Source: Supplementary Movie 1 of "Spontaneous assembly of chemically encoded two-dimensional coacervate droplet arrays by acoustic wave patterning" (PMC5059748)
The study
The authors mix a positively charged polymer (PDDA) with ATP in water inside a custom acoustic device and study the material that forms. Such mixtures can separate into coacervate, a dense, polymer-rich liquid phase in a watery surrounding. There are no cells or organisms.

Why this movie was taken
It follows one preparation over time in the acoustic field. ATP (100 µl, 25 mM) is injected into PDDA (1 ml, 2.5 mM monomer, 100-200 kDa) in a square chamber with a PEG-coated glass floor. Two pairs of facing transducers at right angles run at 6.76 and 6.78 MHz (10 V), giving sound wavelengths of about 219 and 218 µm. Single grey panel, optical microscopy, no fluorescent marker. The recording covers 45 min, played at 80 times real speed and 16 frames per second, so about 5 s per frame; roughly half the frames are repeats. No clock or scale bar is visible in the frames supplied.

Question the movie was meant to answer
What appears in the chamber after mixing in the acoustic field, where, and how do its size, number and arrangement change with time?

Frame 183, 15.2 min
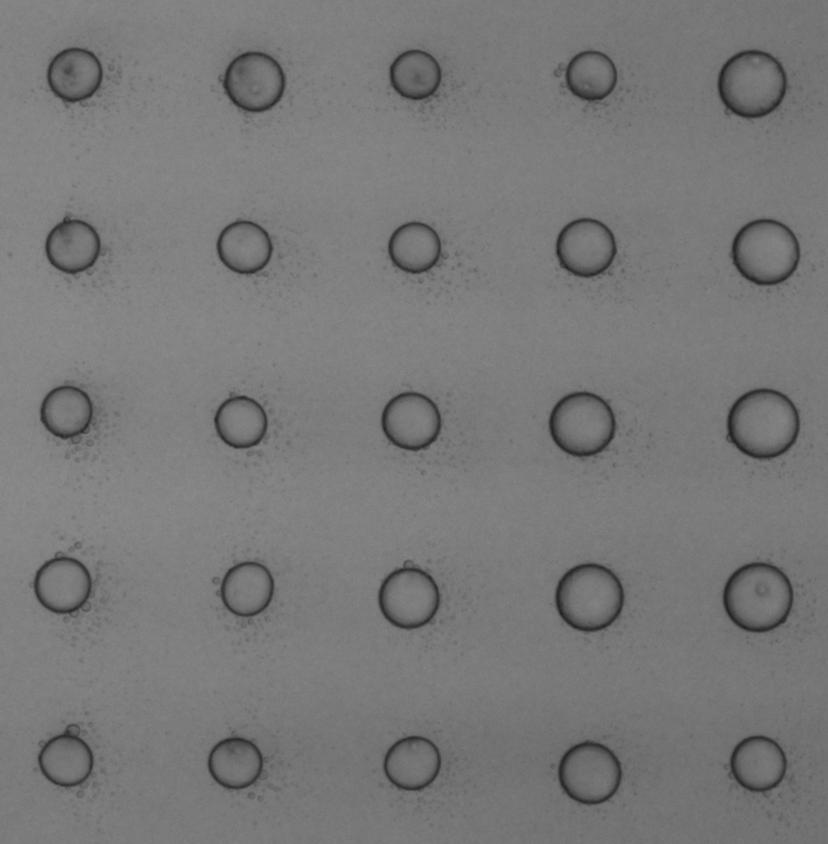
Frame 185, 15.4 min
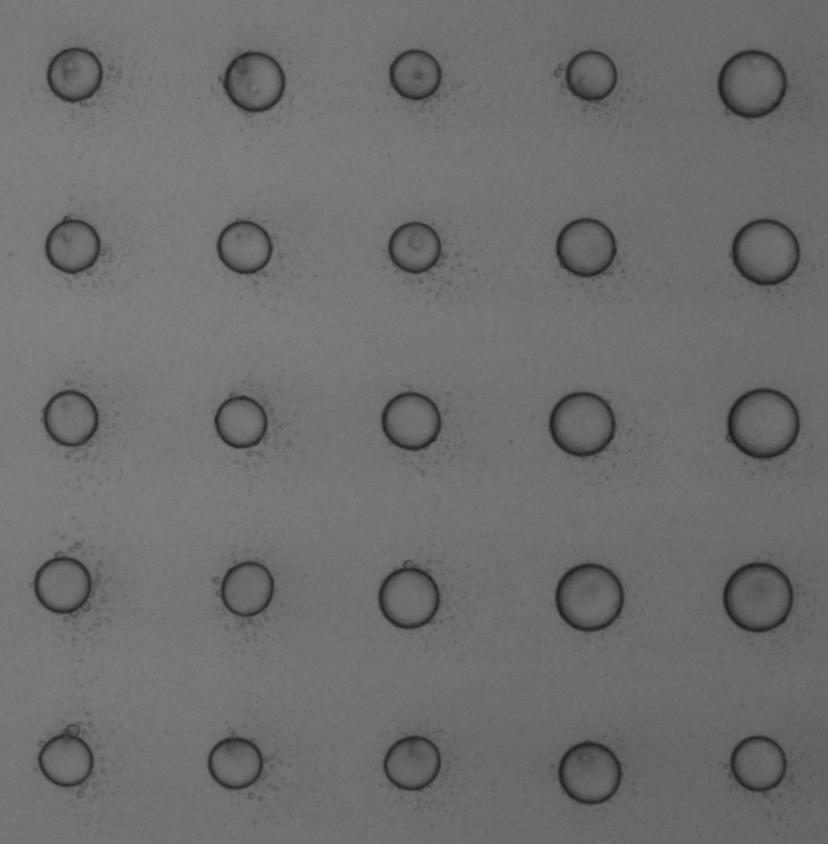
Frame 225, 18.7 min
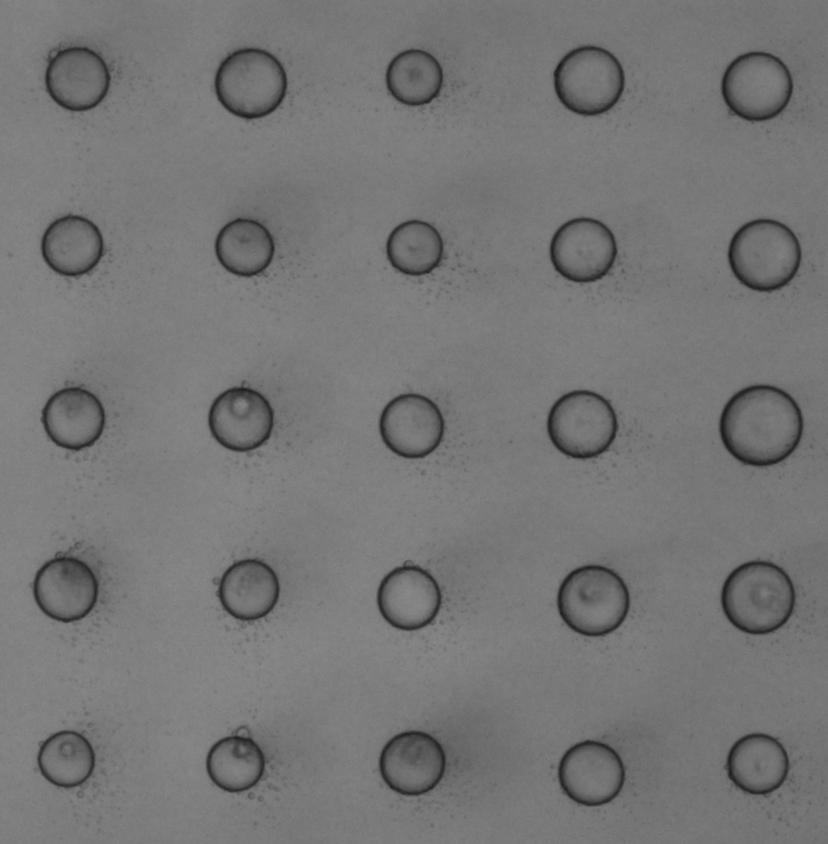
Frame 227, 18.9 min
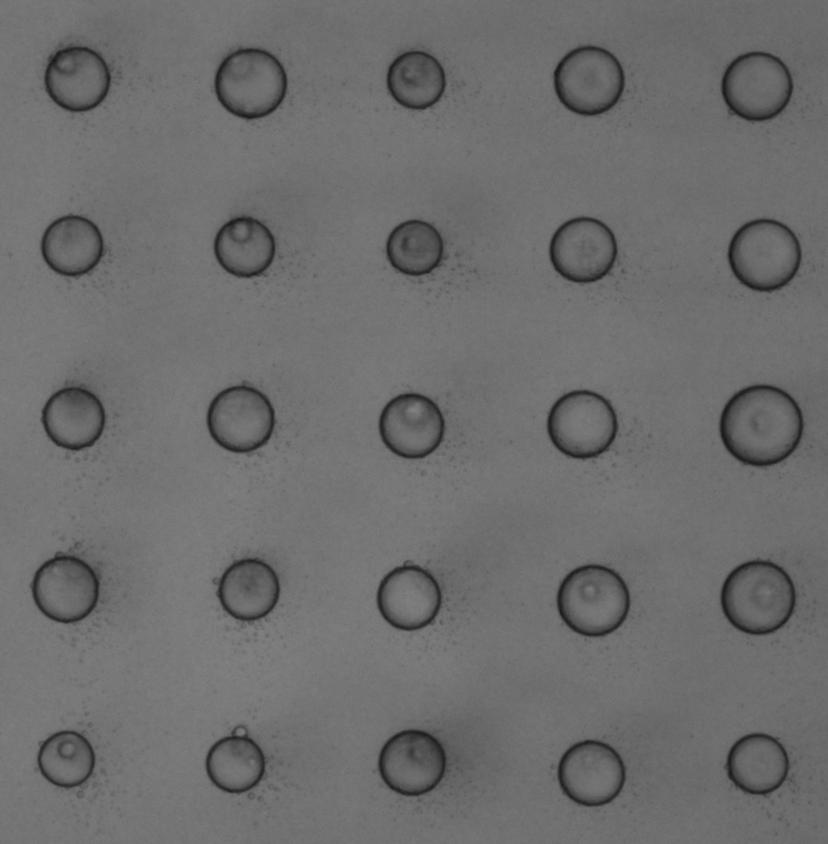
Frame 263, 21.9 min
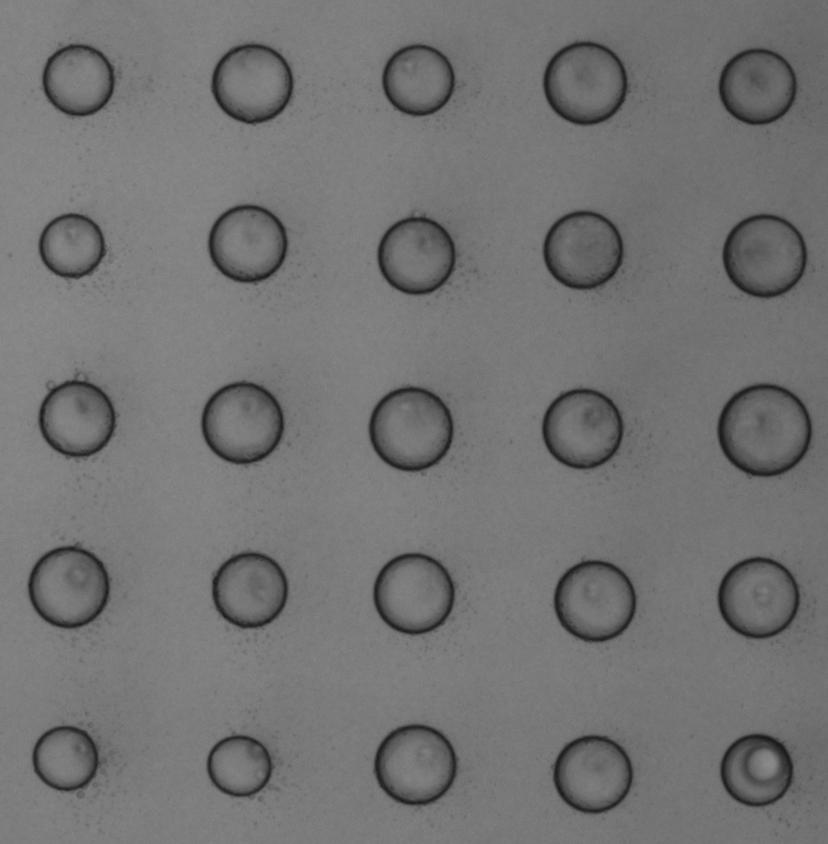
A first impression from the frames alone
Main droplets creep and step into better register with the lattice as they grow. Frames: the leftmost column is bowed up to about 15 min, with its lower droplets roughly 5-7 µm out of line (109 µm spacing assumed, contact-sheet precision only). By 36 min it is nearly straight. The fourth-row droplet moves gradually over roughly 20 min. The bottom-left one makes most of its move in the 33.5 min fusion, and the third-row one stepped at 15.4 min. The rightmost column moves much less. Established: acoustic trapping force scales roughly with volume, while contact-line pinning scales roughly with contact size. Inference: small early droplets stuck off-node, and growth plus fusion kicks let trapping overcome pinning. The lattice would then improve with age rather than being set at the start.

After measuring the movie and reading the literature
Stuck droplets shift mostly in jumps
As they grow, droplets held in a sound-wave grid shift a few micrometres across the glass, mostly in sudden jumps (124 of 161 came with a jump in size), but the grid as a whole does not measurably become more regular.

The headline claim fails first. Across 25 droplets, the distance from a best-fit lattice is 5.35 px at 15 min and 4.96 px at the end (0.63 µm per pixel); it fell at 15 of 25 sites, a change compatible with zero. Alignment improves somewhat along x and tends to worsen along y, and the residual is unrelated to diameter or growth. This meets the reader's own refutation test. The straightening column, whose spread does fall from 4.5 to 1.1 px, was one chosen line among ten.

The motion itself is real: specks on the glass stay put. Between 15 and 45 min 23 of 25 droplets move right and 21 of 25 down, on average 6 and 4 px. They begin up and left of the cloud of tiny droplets that first marked each site and end nearly centred on it; 19 of 25 finish closer. But scatter about the mean offset hardly changes, so this is a shared shift and not individual ordering.

Most motion is in steps. Of 161 steps, 124 came with growth, against about 53 expected at shifted times, and 118 pointed toward the early cloud. Steps die away as growth stops, although droplets are then largest, the opposite of a simple size-driven escape from pinning. The edge behind the droplet pulled in during 99 of 161 steps, against 4 of 161 control times, and in 33 of the 38 largest. At the bottom-left fusion it retreated 7 px after 20 static frames, and the merged outline stayed out of round to frame 520.

Seen, then, is release of the contact line, usually together with growth. Counting against a stronger claim: 37 steps lacked growth, 62 lacked clear rear retreat, 43 pointed elsewhere, and only 84 of 232 growth jumps carried a step. About half the steps could be plain centre-of-mass shifts, and slow creep contributes. What pulls the droplets is untested. Acoustic force, capillary rounding after an off-centre merger and node drift all remain possible; the stripes were too unstable to locate nodes.

The paper reports strong attachment, fixed positions once the field is off, and coalescence, but its plots of growth concern diameter. Supplementary Fig. 4 appears to show this recording without comment on position, and Supplementary Fig. 10 shows the attached hemispheres. Arrays in the other movies deviate by 3-4.5% of spacing, so perfect register may be the wrong standard. Stick-slip of pinned droplets is known physics; this is a modest instance from one movie without replicate.

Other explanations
1. Centre-of-mass shift by merging alone (about 25% as sufficient; it surely contributes). For: 49% of 141 steps from frame 122 are small enough for the added volume. Against: 51% need a lever longer than contact allows, 30% more than twice it, and rear edges retreat (99 of 161). Caveats: volume is taken as diameter cubed, and a free droplet rounding up after an off-centre merger would also pull its rear edge in, so retreat shows depinning, not an acoustic pull.
2. Off-centre landing of material on top (about 15%). Inner-spot direction against step direction: mean cosine 0.10±0.06 in 135 events, control -0.04: weak, not excluded.
3. Node drift from heating or composition (about 25% for part of the common shift). For: 23 of 25 droplets moved right; the recentring is a shared shift; background stripes moved and changed orientation around 12-14 min (unreliable after frame 150). Against: steps at different sites are not synchronised beyond a jitter null (0.75 against 0.72-0.83), but pinned droplets could follow a node shift asynchronously.
4. Camera or stage drift: excluded.
5. The reader's version, growth lets trapping win and the lattice improves with age (about 10%): no size relation, no measurable fall in residual, fewest steps when largest.
6. The sound lattice is not perfectly square, so ideal register is the wrong target (about 50%, compatible with the best explanation): loosely attached aggregates in movies 3-4 sit 3-4.5% off.

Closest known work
Nearest opened: PMC5059748 (source): same system, strong attachment and coalescence; it does not measure displacement in growth. PMC6658542 (opened passages): same recipe, droplets strongly bound to PEGylated glass at 110 µm spacing; no motion during growth in the passages read. PMC4667246 (opened passages): stick-slip of a contact line from competing pinning and depinning; simulated evaporating droplets, no acoustics or coalescence. Abstract only: PMC8154864 (droplet pinning and depinning in simulation), PMC5539529 (radiation force against streaming on solid particles).
Left as new: counts of growth-linked jumps, with rear-edge retreat, for pinned coacervates in an acoustic lattice. Not found in 9 searches of open papers; closed literature not searched.

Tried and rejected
Threshold segmentation was biased by satellites and soft rims; replaced by robust rim fits. Whole-frame phase correlation could be dominated by droplets; replaced by masked correlation with a positive control. Background stripes as a node map failed after about frame 140. Inner-spot direction gave no clear prediction. Leave-one-out distance to the final lattice fell 9.65 to 5.59 px but is biased, because the final lattice is the reference and the common shift contributes. A rear-edge estimate from circle fits gave 132 of 161 but assumes round droplets; the direct edge measurement, 99 of 161, is used instead. The droplet-to-cloud RMS fall (11.7 to 7.1 px) is not taken as better ordering, since scatter about the mean offset hardly changed.

